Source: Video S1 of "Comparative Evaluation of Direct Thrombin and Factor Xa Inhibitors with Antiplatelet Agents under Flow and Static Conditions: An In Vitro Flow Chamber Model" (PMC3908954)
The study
The authors perfuse human whole blood from healthy volunteers, spiked with anticoagulants (dabigatran, a thrombin inhibitor, or rivaroxaban, a factor Xa inhibitor) with or without two antiplatelet agents, through microchip capillaries coated with collagen and tissue thromboplastin, and monitor thrombus formation.

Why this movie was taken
It shows the thrombus formation process inside the capillary at 600 s⁻¹, the study's arterial shear rate. Three labelled panels, left to right: control; dabigatran 250 nM; dabigatran 250 nM + ASA (aspirin) + AR-C (AR-C66096, a P2Y12 antagonist). The study used aspirin at 100 µM and AR-C66096 at 1 µM. Blood is citrated, treated with corn trypsin inhibitor, recalcified and run at 37 °C. Colour view; no fluorescent marker is mentioned. The label "ARchip" names the chip; its thromboplastin level is not stated. The capillary is 300 µm wide and 80 µm deep; no scale bar. The printed clock runs from 0 to 18 min; the picture is faded almost to black in the last frame.

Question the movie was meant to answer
Does thrombus formation in flowing blood differ between the three treatments, and if so when and where in the capillary?

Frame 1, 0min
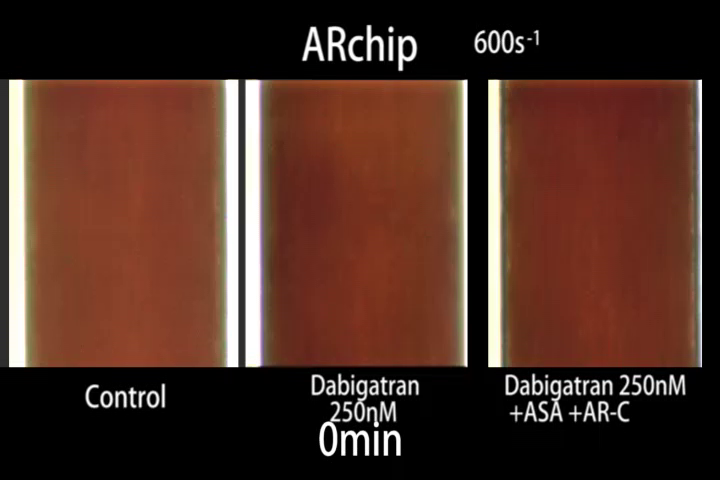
Whole human blood is starting its run through three capillaries whose collagen and tissue thromboplastin coating imitates an injured artery wall. From other work, platelets at this shear tether through von Willebrand factor and GPIb, grip collagen through GPVI, then release ADP and thromboxane A2, which recruit more platelets through activated integrin αIIbβ3. In parallel, tissue factor with factor VIIa starts thrombin generation; thrombin makes fibrin and is itself a strong platelet activator. Corn trypsin inhibitor blocks factor XIIa, so the coating, rather than contact activation, should drive clotting, and recalcification restores the calcium coagulation needs.

The treatments remove these signals in steps: dabigatran blocks thrombin, and the third capillary also loses thromboxane synthesis (aspirin) and ADP signalling through P2Y12 (AR-C66096). The comparison therefore asks whether platelets can still build a thrombus without thrombin, and whether they then depend on ADP and thromboxane.

At 0 min, red cells fill all three lumens almost uniformly from wall to wall, and no capillary holds a distinct thrombus. Haemoglobin supplies the contrast, so a growing platelet mass should probably appear as a paler patch that excludes red cells. Single adherent platelets would be missed here, and the slight shade differences between capillaries are not evidence of a drug effect.

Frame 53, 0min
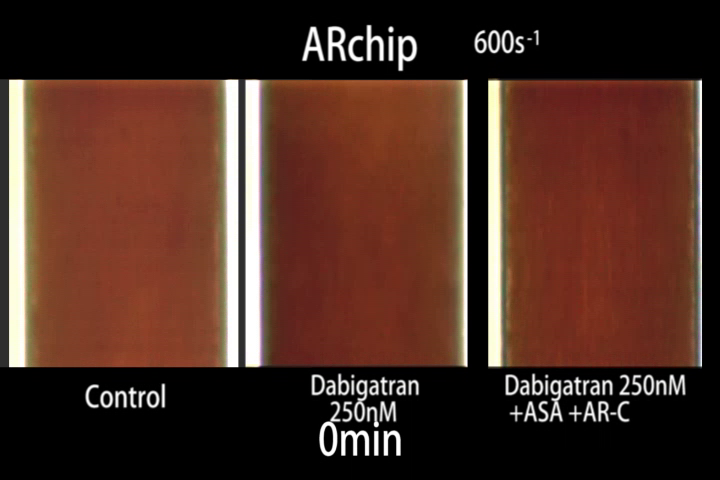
The blood fills all three capillaries, and no platelet mass large enough to displace red cells has formed, with or without the inhibitors. The view is already being scanned along the channels: faint texture on the walls and in the lumens slides the same way at the same rate in all three, so its shifting does not by itself show flow. Red cells could not be followed in any case. At the 10 µl/min that gives 600 s⁻¹ in this chip (PMC5547037), mean blood speed is about 7 mm/s, many cell lengths between video frames. Most small pale flecks along the walls last only moments, which fits material passing by; a few travel with the scan and so are fixed to the wall. They are too small to tell early platelet clusters from irregularities of the chip.

This quiet start, still within the clock's first minute, fits a lag phase. Platelets are probably already tethering to collagen singly or in small clusters, hidden behind a deep column of haemoglobin, while tissue factor–factor VIIa produces only traces of thrombin. The drugs cannot yet be told apart because the amplification they block has not produced a visible thrombus even in the control.

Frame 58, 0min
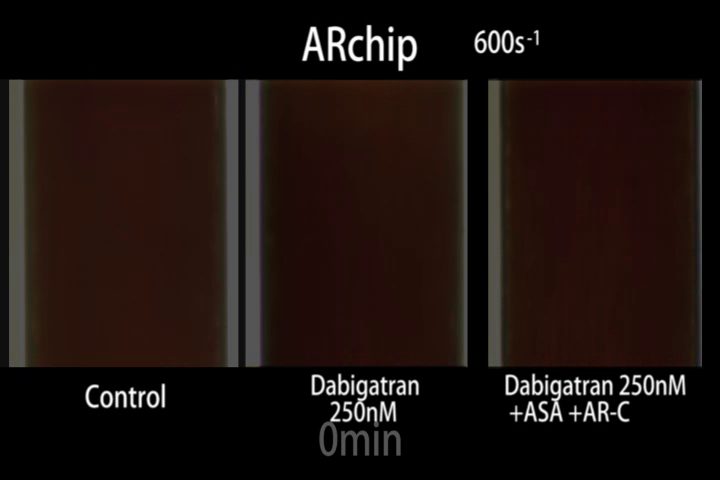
The blood shows no new thrombus in any capillary: red cells still fill each lumen from wall to wall, and no pale patch persists or grows. The darkening is an edit fade, dimming the walls and printed clock along with the blood, so it does not mean that red cells are packing or that a clot is forming.

Brief pale flecks flicker beside the walls of the control and dabigatran capillaries as well, and had already done so in the control earlier, so they are not peculiar to the triple treatment. They are perhaps passing gaps in the red-cell column at the wall, where flow thins the red cells and pushes platelets outward, but platelets cannot be identified here.

The opening stretch therefore gives a shared baseline free of visible thrombus. It cannot show whether thrombin, ADP or thromboxane matters yet, because none of the capillaries, control included, has visibly entered the amplification phase these drugs target.

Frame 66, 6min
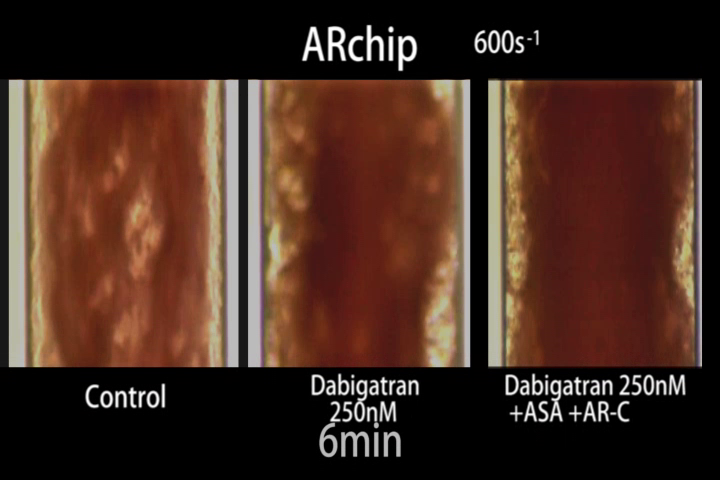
Platelets have now built thrombi large enough to displace red cells in all three capillaries, so blocking thrombin, even with thromboxane and P2Y12 signalling also blocked, has not abolished deposition. The growth itself fell in the cut between 0 and 6 min, so its onset and order are unknown.

Treatment does seem to affect where the mass sits. Control thrombi line both side walls and also form patches across the mid-lumen, drawn out along the flow. Dabigatran-treated blood carries broad wall deposits, with faint patches farther in; this capillary is out of focus, so its lumpy look and the weakness of its central patches should not be compared with the sharper panels. Under triple treatment, the deposits are narrower, roughly 30–40 µm deep at each wall, leaving about three quarters of the width clear.

Collagen signalling through GPVI, with ADP and thromboxane, probably sustains the thrombin-independent aggregates; removing the latter two may limit their inward growth. Lower shear near the channel corners could favour wall deposits. Fibrin cannot be distinguished from platelets here, and each treatment is represented by one field.

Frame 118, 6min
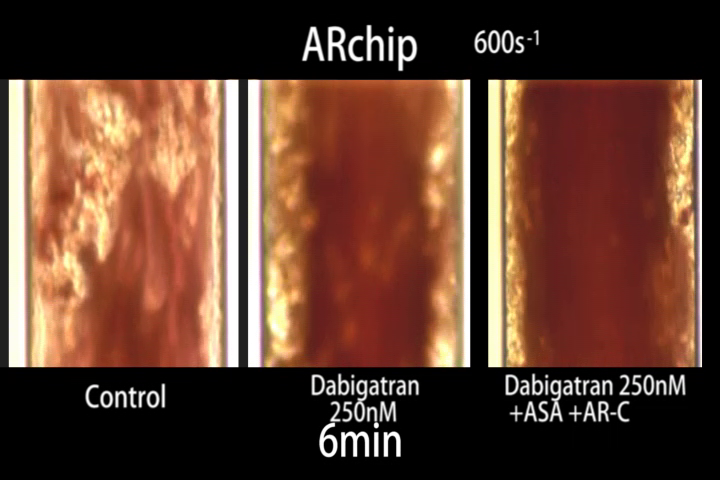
The thrombi differ along the capillary more than they change with time here. Wall and mid-lumen deposits slide past together without changing shape in all three capillaries, so the view is being scanned along the channel; this is neither growth nor embolisation. My earlier "one field" caveat therefore softens: each treatment now shows a longer stretch, though still from one run.

Control blood has built a much larger mass than the earlier patches suggested, reaching from one side wall across much of the lumen. Its ragged, finger-like edges and neighbouring tapered streaks run along the flow, leaving red-cell-rich lanes between them. Thrombin probably supports this spread by activating platelets and forming fibrin that anchors aggregates against shear, although fibrin is not resolved.

Dabigatran-treated blood keeps thick, lumpy deposits along both walls, with only faint central patches. Under triple treatment the deposits stay thinner and patchier at the walls, and the centre remains clear, strengthening the idea that ADP and thromboxane help aggregates build inward when thrombin is blocked.

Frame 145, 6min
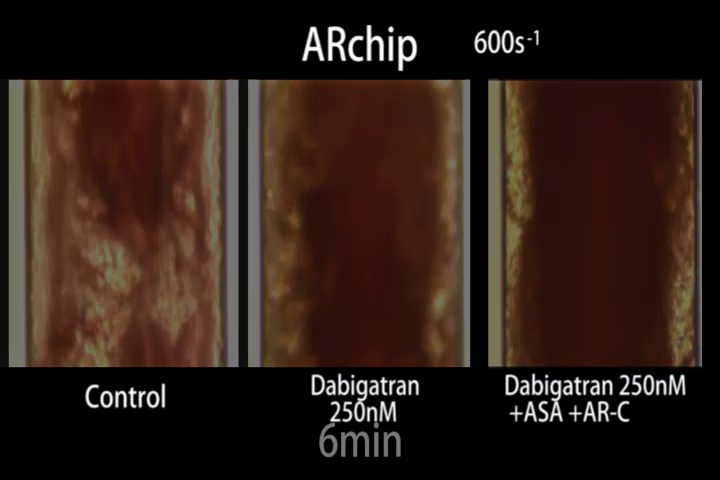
The control thrombus now proves to be a local narrowing rather than a uniform lining: two platelet-rich masses face each other across the lumen with only a narrow lane between them, and the next stretch along the channel opens into a dark, red-cell-filled centre. The deposits keep their shapes as they slide past together, so the view is still being scanned and no growth or detachment is seen. Paler blood beside the masses probably means that thrombus also occupies part of the channel depth, shortening the haemoglobin column.

If flow is maintained, such a narrowing should raise shear locally; in other flow systems this promotes von Willebrand factor-dependent platelet capture. Thrombin-activated platelets and fibrin could help the mass withstand that force.

Dabigatran-treated blood has few central patches in this stretch, though a blurred pale layer reaches inward from the walls. Under triple treatment, deposits bulge locally but remain at the walls. Deposition is therefore patchy under every treatment, which limits comparisons of amount. The final dimming is an edit fade.

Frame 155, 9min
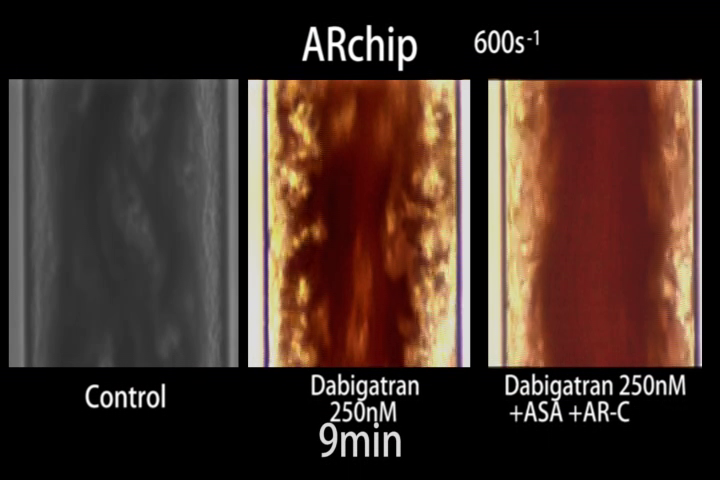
Platelets in the triple-treated blood have kept accumulating on the walls since 6 min, so blocking thrombin, thromboxane and P2Y12 together has not halted deposition. The same stretch of channel is being viewed again, so this is growth at one place, not patchiness: the layers have gone from roughly 35 to nearly 60 µm deep, and the clear central stream from about three quarters to six tenths of the width. The growth itself fell in the cut.

Dabigatran-treated blood now shows coarse lobed masses on both walls and streamlined patches in mid-lumen. Much of this apparent advance is sharper focus: lobes and central patches lie where blurred ones lay at 6 min, and the share of the view filled by red cells has fallen too little to establish growth. The sites of mid-lumen deposition were therefore already set by 6 min.

Collagen–GPVI and von Willebrand factor adhesion, perhaps with residual P2Y1 signalling, probably sustain the wall layers. ADP–P2Y12 and thromboxane seem to matter more for mid-lumen islands.

The control is now a still, desaturated picture with elongated thrombi across the lumen. It perhaps marks a run ended by occlusion, but neither stopped flow nor further growth can be read from it.

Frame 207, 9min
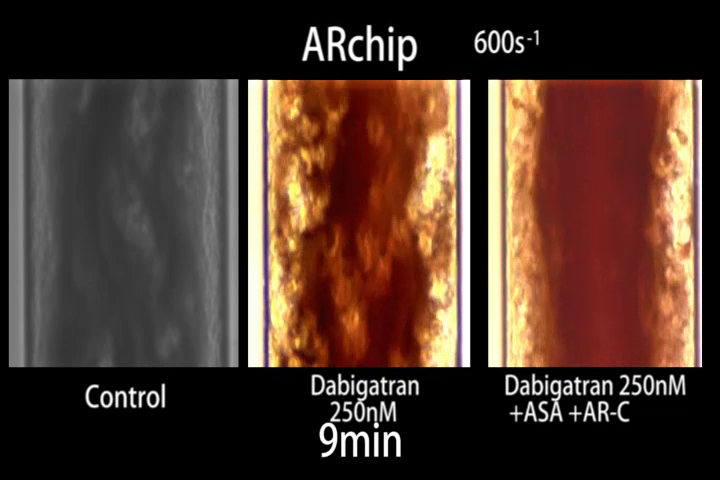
With thrombin largely inhibited, platelets have built anchored aggregates across the mid-lumen as well as along the walls. In dabigatran-treated blood, the central patches slide past in step with the wall lobes and keep their shapes, so they are attached thrombus seen by scanning, not emboli or new growth. Farther along they crowd into a ragged band nearly spanning the lumen, with red-cell lanes between them. The same stretch already held faint, out-of-focus patches in these positions at 6 min, so the band grew from, or simply sharpens, sites that platelets had seeded by then. Its remaining blur suggests it sits on the floor or roof.

Triple-treated blood shows no such patches: its granular wall layers vary in thickness, but the centre stays uniformly dark along the whole stretch. A thin platelet layer there could still be hidden by haemoglobin. The two drug regimens now leave a similar total share of the view to red cells, about six tenths, so they differ here more in where platelets accumulate than in how much lumen is covered. Shear is normally higher at mid-floor than in the corners, so aggregates there probably rely more on ADP–P2Y12 and thromboxane to keep αIIbβ3 active and hold together.

The control remains a still picture and adds nothing new.

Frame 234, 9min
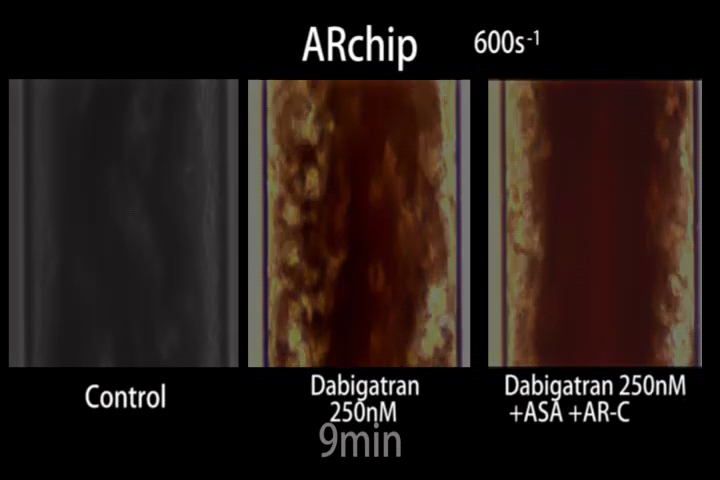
The dabigatran-treated thrombus holds its shape against the passing blood. A small mid-lumen clump keeps its outline and its spacing from the wall lobes as the scan moves along, so it is anchored; no growth or detachment is seen. The band that nearly spanned the lumen now leaves view, giving way to a continuous red-cell lane between a thick, lumpy deposit on one wall and a more diffuse layer on the other. That band was therefore a local narrowing, as in the control at 6 min.

These aggregates are probably held by αIIbβ3 bridging through fibrinogen and von Willebrand factor. Near tissue factor, some thrombin may escape 250 nM dabigatran, so residual fibrin could help too.

Triple-treated deposits remain uneven but confined to the walls, beside a clear centre, consistent with ADP and thromboxane supporting inward growth. The control is still a frozen picture, and the final dimming is an edit fade.

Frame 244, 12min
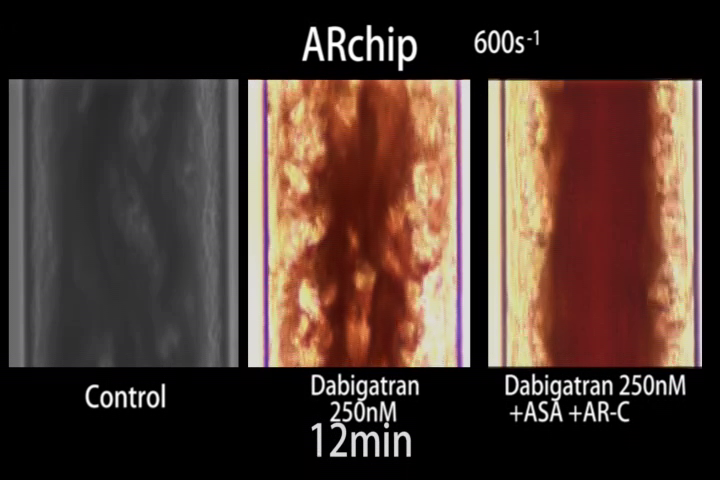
Platelet deposits have grown under both drug regimens between 9 and 12 min, again unseen within the cut. The scan has returned to the same stretch, so the two times can be compared place by place. In dabigatran-treated blood, lobed wall masses now reach much farther inward, and a streamlined patch that stood in mid-lumen at 9 min is now a clump with a drawn-out body, splitting the remaining blood into narrow red-cell lanes. The clump keeps its place between the lobes, so it is anchored. With thrombin largely inhibited, ADP and thromboxane released by activated platelets probably keep recruiting others onto these surfaces, while residual fibrin remains possible.

Triple-treated deposits have thickened modestly, from nearly 60 to about 70 µm at each wall: the dark central stream is narrower but still takes up roughly half the width, without visible islands. The deposits are now nearly continuous, with a pale, finely streaked zone against each wall and a granular inner edge. This zone may be compacted platelets, though fibrin or trapped plasma could look similar. Wall accumulation therefore continues with both amplifiers blocked, and the patterns still diverge mainly in mid-lumen.

The control remains a still picture.

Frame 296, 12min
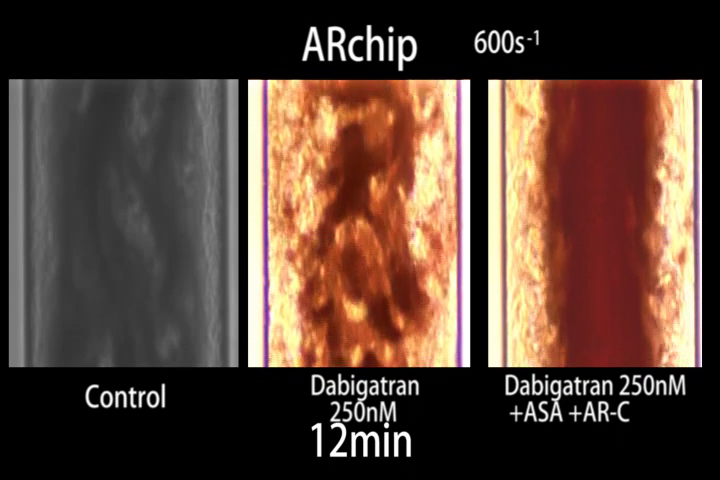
In dabigatran-treated blood, the platelets have bridged nearly the whole lumen in this stretch, showing that substantial narrowing can develop with thrombin largely inhibited. Wall lobes merge with mid-lumen aggregates, leaving tapered red-cell lanes and a darker pocket ringed by an arch of thrombus. The arch stands where the ragged band of separate patches lay at 9 min, so those anchored islands have since enlarged and fused; along the whole stretch the share left to red cells has fallen from nearly six tenths to about a third. Within the present scan all structures slide past unchanged, so no growth or detachment is caught live. In other work, blood with no thrombin activity perfused over collagen also went on to block its channels with platelets, though at venous shear (PMC9873445).

The brownish, semi-transparent areas probably combine thrombus on the floor or roof with red cells in the remaining depth, so complete occlusion cannot be claimed. The pocket could hold slowed or trapped red cells, but their motion is not resolved. Sheltered spaces between aggregates could retain ADP and thromboxane, and perhaps thrombin that escapes inhibition, reinforcing growth there.

Triple-treated deposits form thick, granular wall layers with slightly uneven inner edges, yet leave a continuous central stream about half the width. This strengthens the view that ADP–P2Y12 and thromboxane support bridging more than wall attachment. The control is still a frozen picture.

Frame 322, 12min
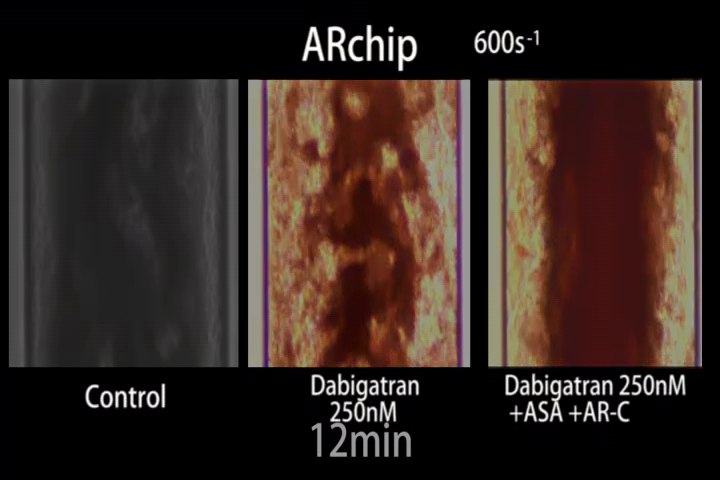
In dabigatran-treated blood, the platelets have built a connected but still incomplete barrier. A narrow bridge joins one wall mass to a mid-lumen clump, crossing a place where the red-cell lane was open at 9 min, while a dark lane curves around the clump's other side. The bridge is therefore growth since then, though it formed within the cut. The next stretch has a wider lane with a few compact clumps. Bridge, clump and lobes slide past together unchanged, so nothing grows or detaches during the scan itself.

Platelets are probably spanning the gap through αIIbβ3 bound to fibrinogen and von Willebrand factor, perhaps stiffened by residual fibrin. The bridge may instead lie on the floor or roof, with blood passing over or under it.

Triple-treated platelets form rounded bulges on the wall layers, and a faint paler strip just inside one layer hints at thin deposit on the floor or roof. My "clear centre" therefore means free of bulky aggregates, not necessarily of platelets. The control is still frozen, and the dimming is an edit fade.

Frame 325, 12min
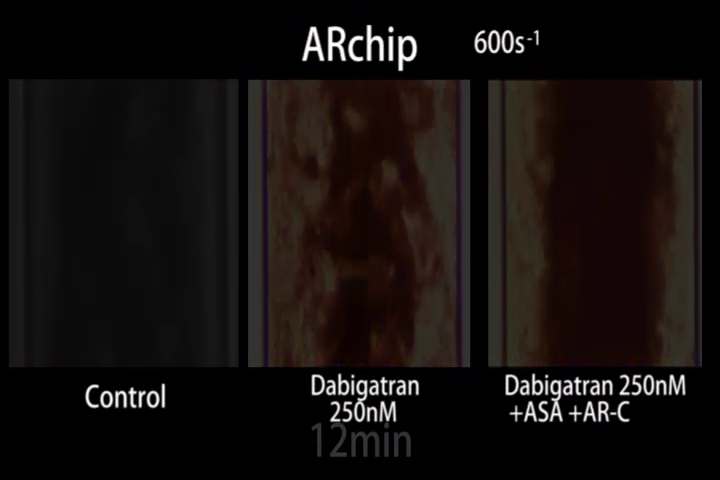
Neither drug-treated thrombus visibly changes in this brief interval. In dabigatran-treated blood, the platelet bridge stays joined to both the wall mass and the mid-lumen clump, and the red-cell lane around the clump stays open. Under triple treatment, the bulging wall layers keep their inner edges beside the dark central stream. The darkening is the edit fade, so it does not report red-cell packing or clotting.

The scan continues, carrying bridge, clump and wall layers along together by about 20 µm, and nothing detaches. That fits firm anchorage, probably through αIIbβ3 bonds, but the moment is too short to test stability, and flow past the bridge cannot be seen. Growth here has appeared only across the minutes-long cuts, so its absence now does not mean that deposition has plateaued. The 12 min contrast therefore stands: bridging aggregates with thrombin inhibition alone, mainly wall-bound deposits when thromboxane and P2Y12 signalling are also blocked. The frozen control adds nothing.

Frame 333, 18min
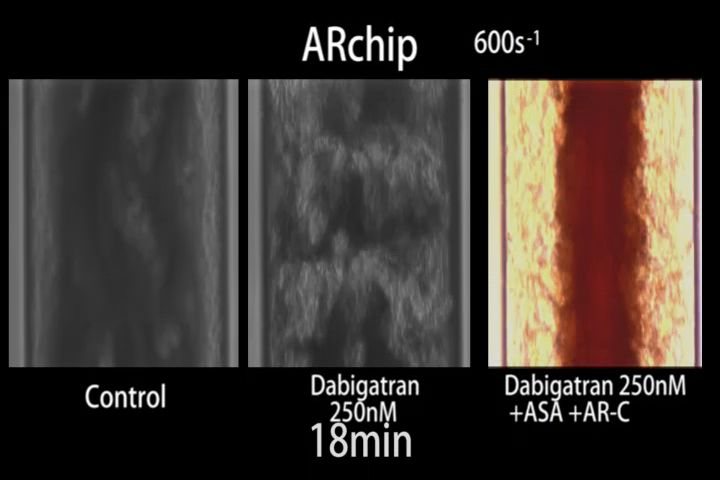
The platelets in triple-treated blood have thickened their wall deposits since 12 min, to about 90 µm on each side from about 70 in the same part of the channel, yet the capillary still has an open lane. The red-cell stream has narrowed from a little over half the width to about two fifths, again within a cut, and remains free of bulky islands. Collagen–GPVI and von Willebrand factor adhesion, with residual P2Y1 signalling or thrombin, probably sustain this growth. Fine reddish wisps along the deposits suggest red cells trapped in or passing over a dense mass, perhaps including fibrin. If flow is maintained, this lane should carry higher shear.

The dabigatran capillary is now also a still, desaturated picture, with arch-like aggregates nearly spanning the lumen; it matches no part of the stretch seen at 12 min, so its 18 min state cannot be read. If this marks occlusion, as I guessed for the control, the sequence is control by 9 min, dabigatran between 12 and 18 min, and triple treatment still open. That would mean thrombin inhibition delays closure, and blocking ADP–P2Y12 and thromboxane delays it further.

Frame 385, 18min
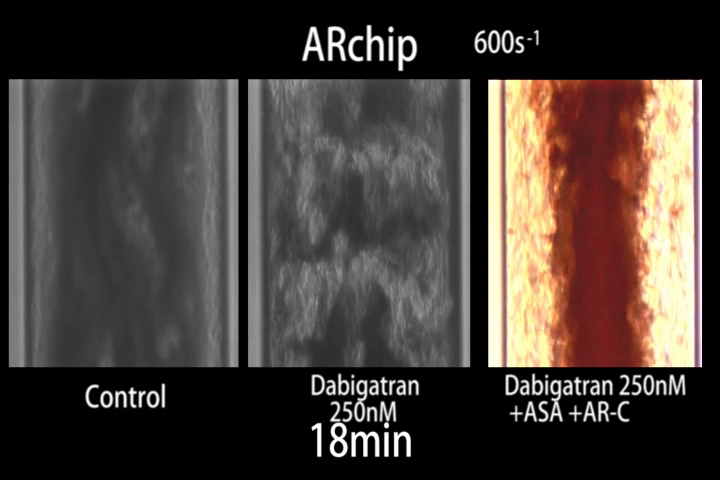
Platelets in the triple-treated blood have built a rougher, more three-dimensional thrombus in this part of the channel, but a continuous red-cell lane remains. Wall deposits, dark notches and an inward-leaning lobe slide past together with their shapes kept, so nothing grows or detaches during the scan. Roughly the same part had straighter, smoother inner edges at 12 min, so the lobe and notches probably arose in the cut.

A brownish, semi-transparent shelf borders the lane and broadens around the lobe. The deposit there probably slopes across the floor or roof, leaving red cells in the remaining depth. Inward growth is therefore limited rather than abolished without thromboxane and P2Y12 signalling, perhaps through collagen, P2Y1 or residual thrombin.

One reddish tuft keeps its place within the wall deposit as the scan moves, favouring trapped red cells over passing ones there. Fibrin could help hold them but is not resolved.

The open lane does not prove flow, since moving cells cannot be followed in it. Control and dabigatran remain frozen pictures.

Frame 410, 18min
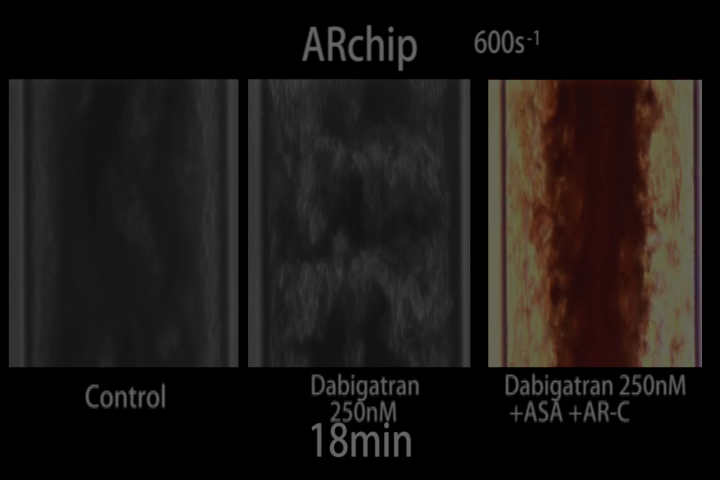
The triple-treated thrombus stays anchored and leaves its lane open to the end of the record. A shelf-like lobe on one wall and a ring-shaped reddish structure within the opposite deposit slide along together with their shapes kept, so the scan is revealing more of the same thrombus, with no growth or detachment. The ring is perhaps red cells trapped around a compact platelet clump, or a small pocket left as aggregates merged. The red-cell lane, about two fifths to half the width, is edged by semi-transparent deposit but crossed by no bridge. The dimming is the edit fade.

Across the sequence, thrombi were visible under all treatments by 6 min. Dabigatran alone still allowed near-spanning aggregates by 12 min, whereas the triple combination kept growth mainly at the walls through 18 min. Collagen adhesion probably sustains wall layers, while ADP–P2Y12 and thromboxane drive bridging. Which of the two matters more cannot be separated, and occlusion in the frozen capillaries remains an inference.

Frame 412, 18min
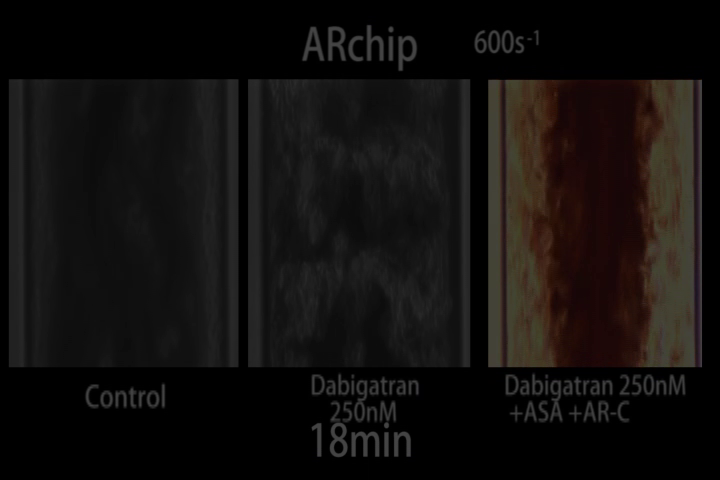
The triple-treated thrombus does not visibly change in this last brief interval. The ring-shaped reddish structure in one wall deposit and a small rounded pale body at the inner edge of the opposite one slide on together with the scan, keeping their shapes and spacing, and the red-cell lane between them stays open and unbridged. The darkening is the edit fade, which also makes the semi-transparent deposit along the lane harder to see, so its apparent retreat is not thrombus loss.

The platelets therefore appear firmly attached, probably through αIIbβ3 bonds and collagen adhesion, but so short a view cannot test stability, and faint shifts of shade in the lane are too weak to prove flow. My split between wall growth and bridging was too clean: these wall layers together fill about half the width or more, so blocking thromboxane and P2Y12 probably slows inward growth rather than sparing only the wall. The other capillaries remain frozen, so their closure is still inferred.

